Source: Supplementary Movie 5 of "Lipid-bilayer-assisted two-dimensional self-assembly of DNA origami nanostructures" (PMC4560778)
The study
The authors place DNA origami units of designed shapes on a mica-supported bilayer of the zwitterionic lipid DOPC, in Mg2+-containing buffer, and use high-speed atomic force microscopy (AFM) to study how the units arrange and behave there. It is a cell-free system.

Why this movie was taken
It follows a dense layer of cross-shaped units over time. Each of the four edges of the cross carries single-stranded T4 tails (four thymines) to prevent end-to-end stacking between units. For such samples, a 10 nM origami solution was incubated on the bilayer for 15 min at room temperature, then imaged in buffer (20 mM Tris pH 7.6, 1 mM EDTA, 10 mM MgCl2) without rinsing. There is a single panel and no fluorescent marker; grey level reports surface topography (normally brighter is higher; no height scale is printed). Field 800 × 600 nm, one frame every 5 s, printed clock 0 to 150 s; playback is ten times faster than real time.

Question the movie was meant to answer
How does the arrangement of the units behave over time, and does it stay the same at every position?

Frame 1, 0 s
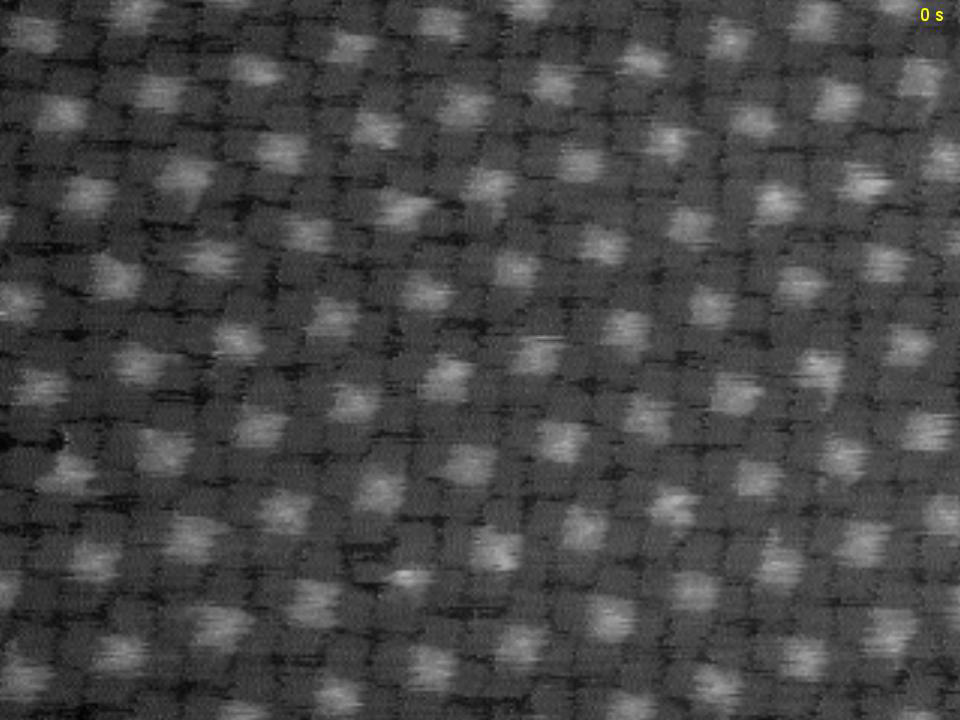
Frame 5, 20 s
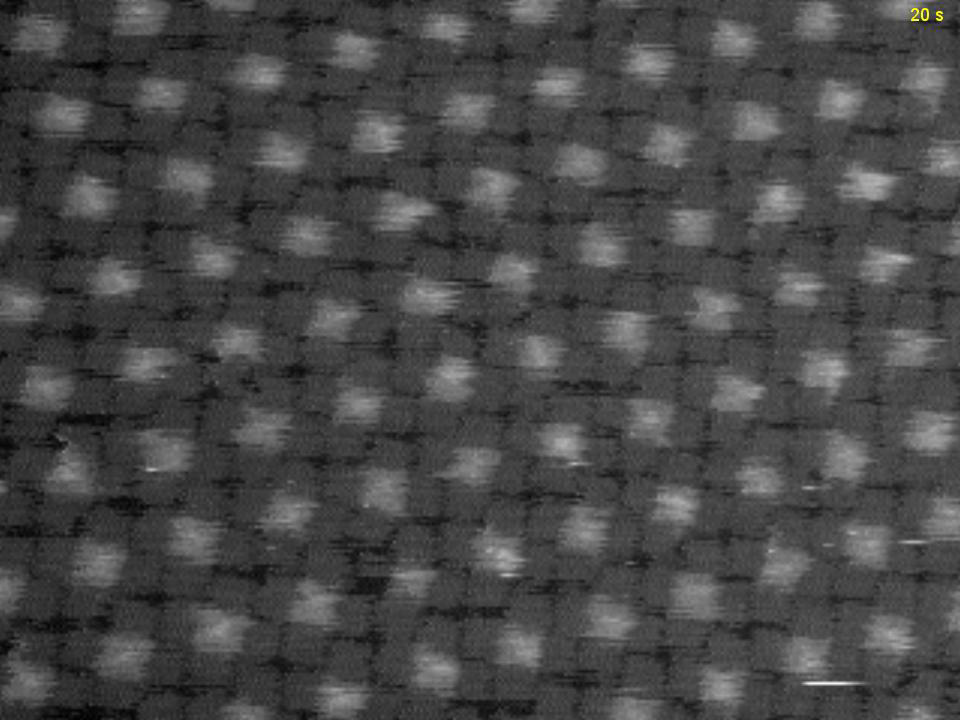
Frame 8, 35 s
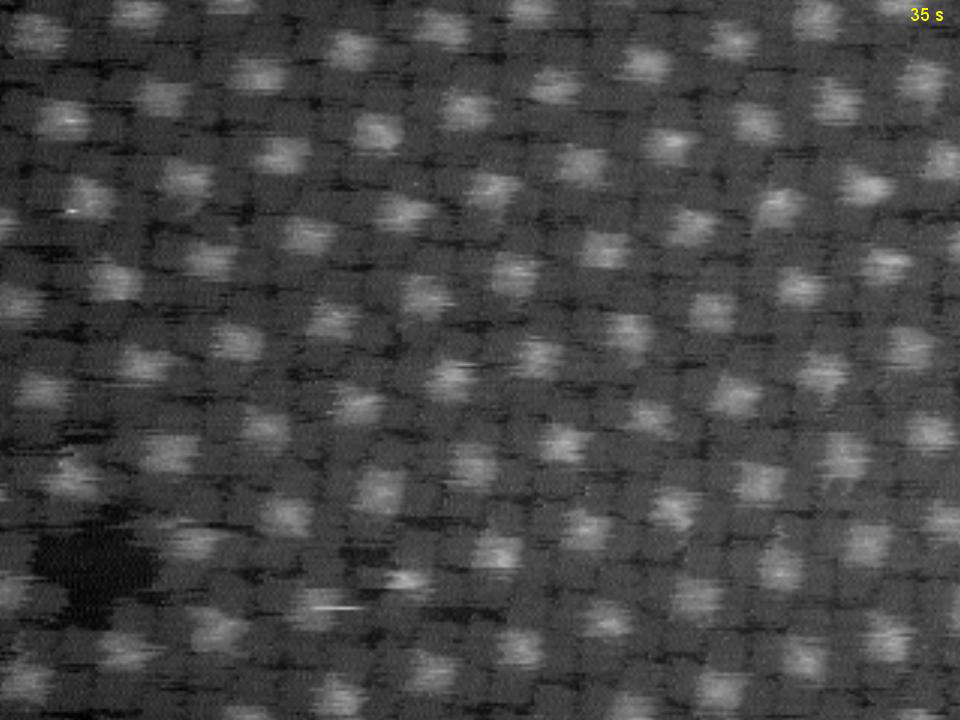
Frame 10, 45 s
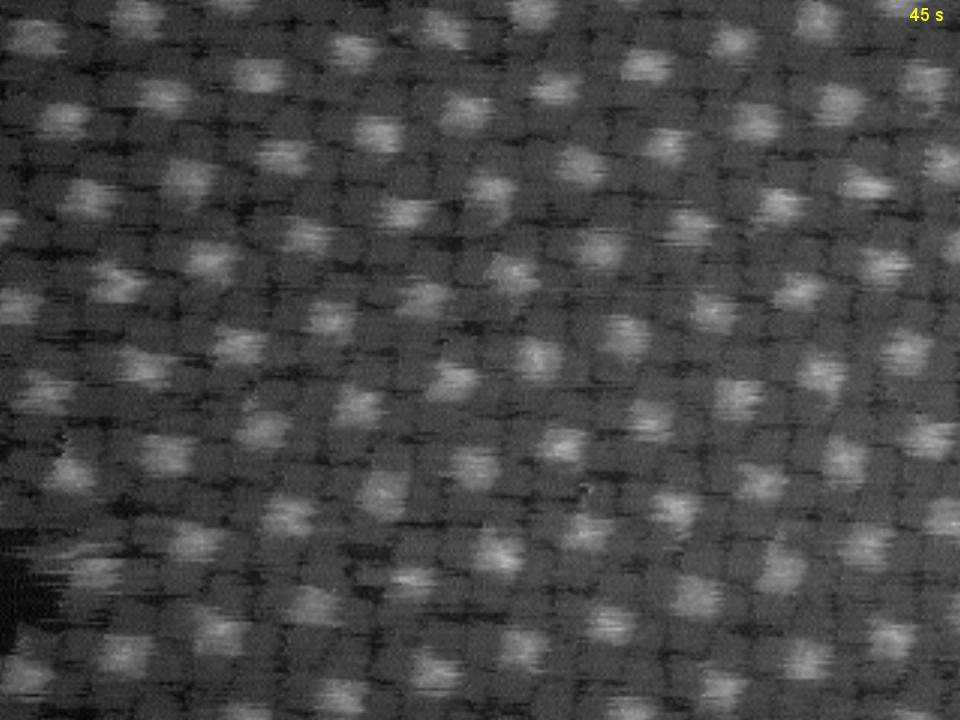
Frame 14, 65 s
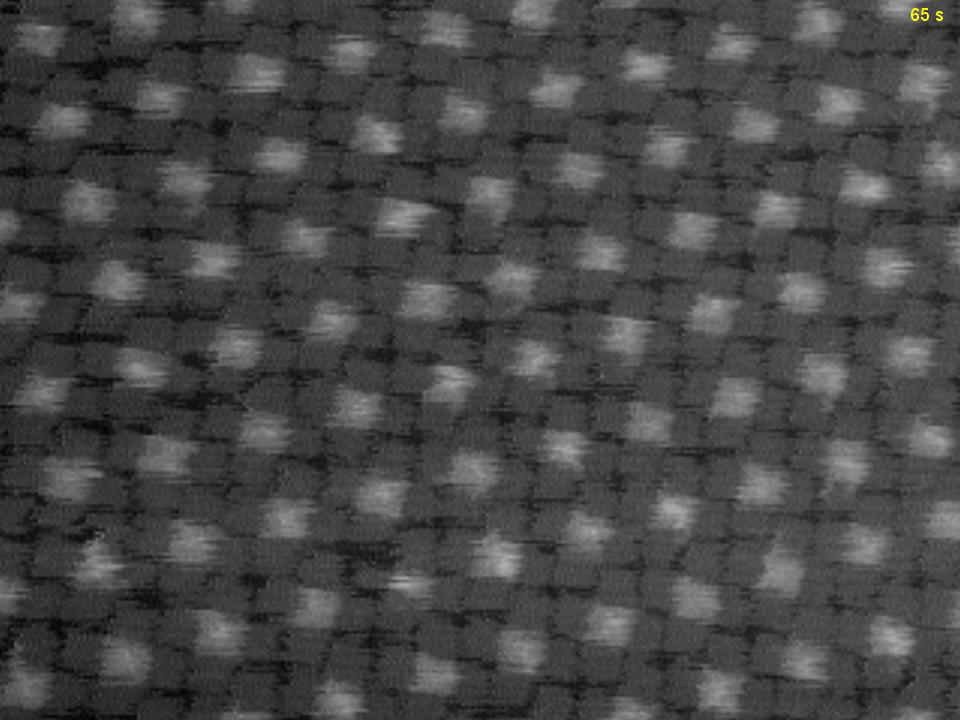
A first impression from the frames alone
The ragged cross keeps its orientation through every hop. Seen: the frayed arm points up at the starting site, after the downward hop (60 s), after the probable slide to the edge and return (85-95 s), and after the inward hop (125-130 s). It never reappears on a side or lower arm. Known: a cross with four similar arms could turn by 90 degrees and still fit the same site. Inference: hops are translations without rotation, because the interlocked arms of the neighbours probably act as rails even while a neighbouring site is empty. Detachment into solution followed by landing would usually scramble the orientation or flip the unit, so this also argues for sliding on the lipid. The notes use the arm only to identify the unit.

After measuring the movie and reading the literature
DNA crosses change places without visibly turning
In a packed layer of DNA crosses on a membrane, one cross with a ragged arm and two of its neighbours each ended up at a neighbouring position facing the same way as before, so they seem to slide into holes without a net turn, though only four such moves could be read clearly.

A close-packed sheet of DNA crosses looks like a static crystal, but a missing unit lets neighbours change places. The first reader noticed that one cross with a ragged arm always pointed it up. I could read four clear site changes, by three units, and in 4 of 4 the unit kept its angle and facing.

Two belong to the ragged cross, which occupies three sites in turn. Its image from frames 1-11 matches later ones unturned at 0.72-0.79, against at most 0.48 for any turned or mirrored version, and ranks first among 63 units in four turns at both new sites. Two belong to neighbours (33 to 60, 47 to 33). Unmoved units pass the same test in 55 of 55 cases. The raggedness is not made by the tip: other units carry lasting features pointing in other directions.

Against: three more assigned hops could not be decided, one match is shared with another unit under a smaller mask, one of 15 single frames prefers a turn, and a score using the arm alone is not specific. The arm in frames 19 and 26 therefore rests on the eye.

Seen: the same unit, one step away, unturned. Inferred: it slid on the lipid. Re-landing from solution would have to restore angle and facing. The paper says the 85 s defect seemed to be filled from bulk, but the ragged cross is back there by 95 s, which favours lateral return for that visit.

The cause is untested. In a model with fixed neighbours and one vacancy, rotation is blocked, but so is hopping, until crosses shrink to 0.81; full rotation opens at 0.80. Fixed rails alone thus do not explain it; neighbours or arms must give way. The tip may drive some hops, as several begin as streaks under it.

Limits: one movie, one vacancy region, 5 s between frames. Random choice among four angles would give 4 of 4 with chance 1/256, or 1/16 if only half-turns fit. Movies 6 and 7 cannot test it.

The source paper reports engaged arms and the diffusing defect; I found no unit or angle tracking there or in the related passages opened. In so tight a tiling the result is unsurprising, so interest is moderate. A marker on one arm, many hops, and several scan rates and densities would decide it.

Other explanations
1. Units do turn in transit and matched by chance: about 8%. With four equally likely angles, 4 of 4 matches has p = 1/256; for the ragged cross alone, 2 of 2 has p = 1/16. If only 180-degree turns fit (the unit has perpendicular layers), 1/16 and 1/4. 
2. Tip pushing contributes to the hops: about 45%. Several vacancy changes begin as streaks under the tip (frames 7, 12, 13, 18, 19, 26), but jumps under the tip are also the ones most easily seen. It would change the cause, not the kept angle. No slower or lighter scan is available. 
3. Raggedness made by the tip: about 2%. Against: it moves with one unit; others point down or right. 
4. Detachment and re-landing of the same unit: about 5%. Angle and facing would have to be regained each time. 
5. Mistaken identity: about 5%. For: arm-only scores are not specific and 33 to 60 ties with unit 23 in one mask. Against: the ragged cross is rank 1 at both new sites in the whole-unit test.

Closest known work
Nearest: PMC4560778 (source; opened): same movie, interlocked arms and a diffusing vacancy. Left as new: following individual units through the vacancy and finding angle and facing kept in 4 of 4 readable site changes. 
PMC9268156 (opened, passages): review restating rearrangement, defect repair and close packing on bilayers; no orientation through hops in those passages. 
PMC9853508 (opened, passages): review of lattice dynamics on mica and lipid; none found. 
PMC12058615 (opened, passages): triangles on mica anneal by desorption, local rearrangement and refilling; no single-unit angle tracking found. 
PMC9799019 (opened, but no passage matched; abstract only): vacancies in 2D colloidal crystals hop and often hop back, as here; the abstract does not treat orientation.

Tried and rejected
Mean arm-height deficit: flagged nothing in frames 1-12. Arm-only single-frame score: not specific enough, so frames 19 and 26 are no longer counted as readable landings. Fingerprints did not identify the newcomer at site 39 or decide hops 52 to 47, 21 to 52 and 12 to 21. The idea that a hop geometrically forbids rotation: not upheld, both open at nearly the same clearance. The features might be the designed loop or 4HB; not established.

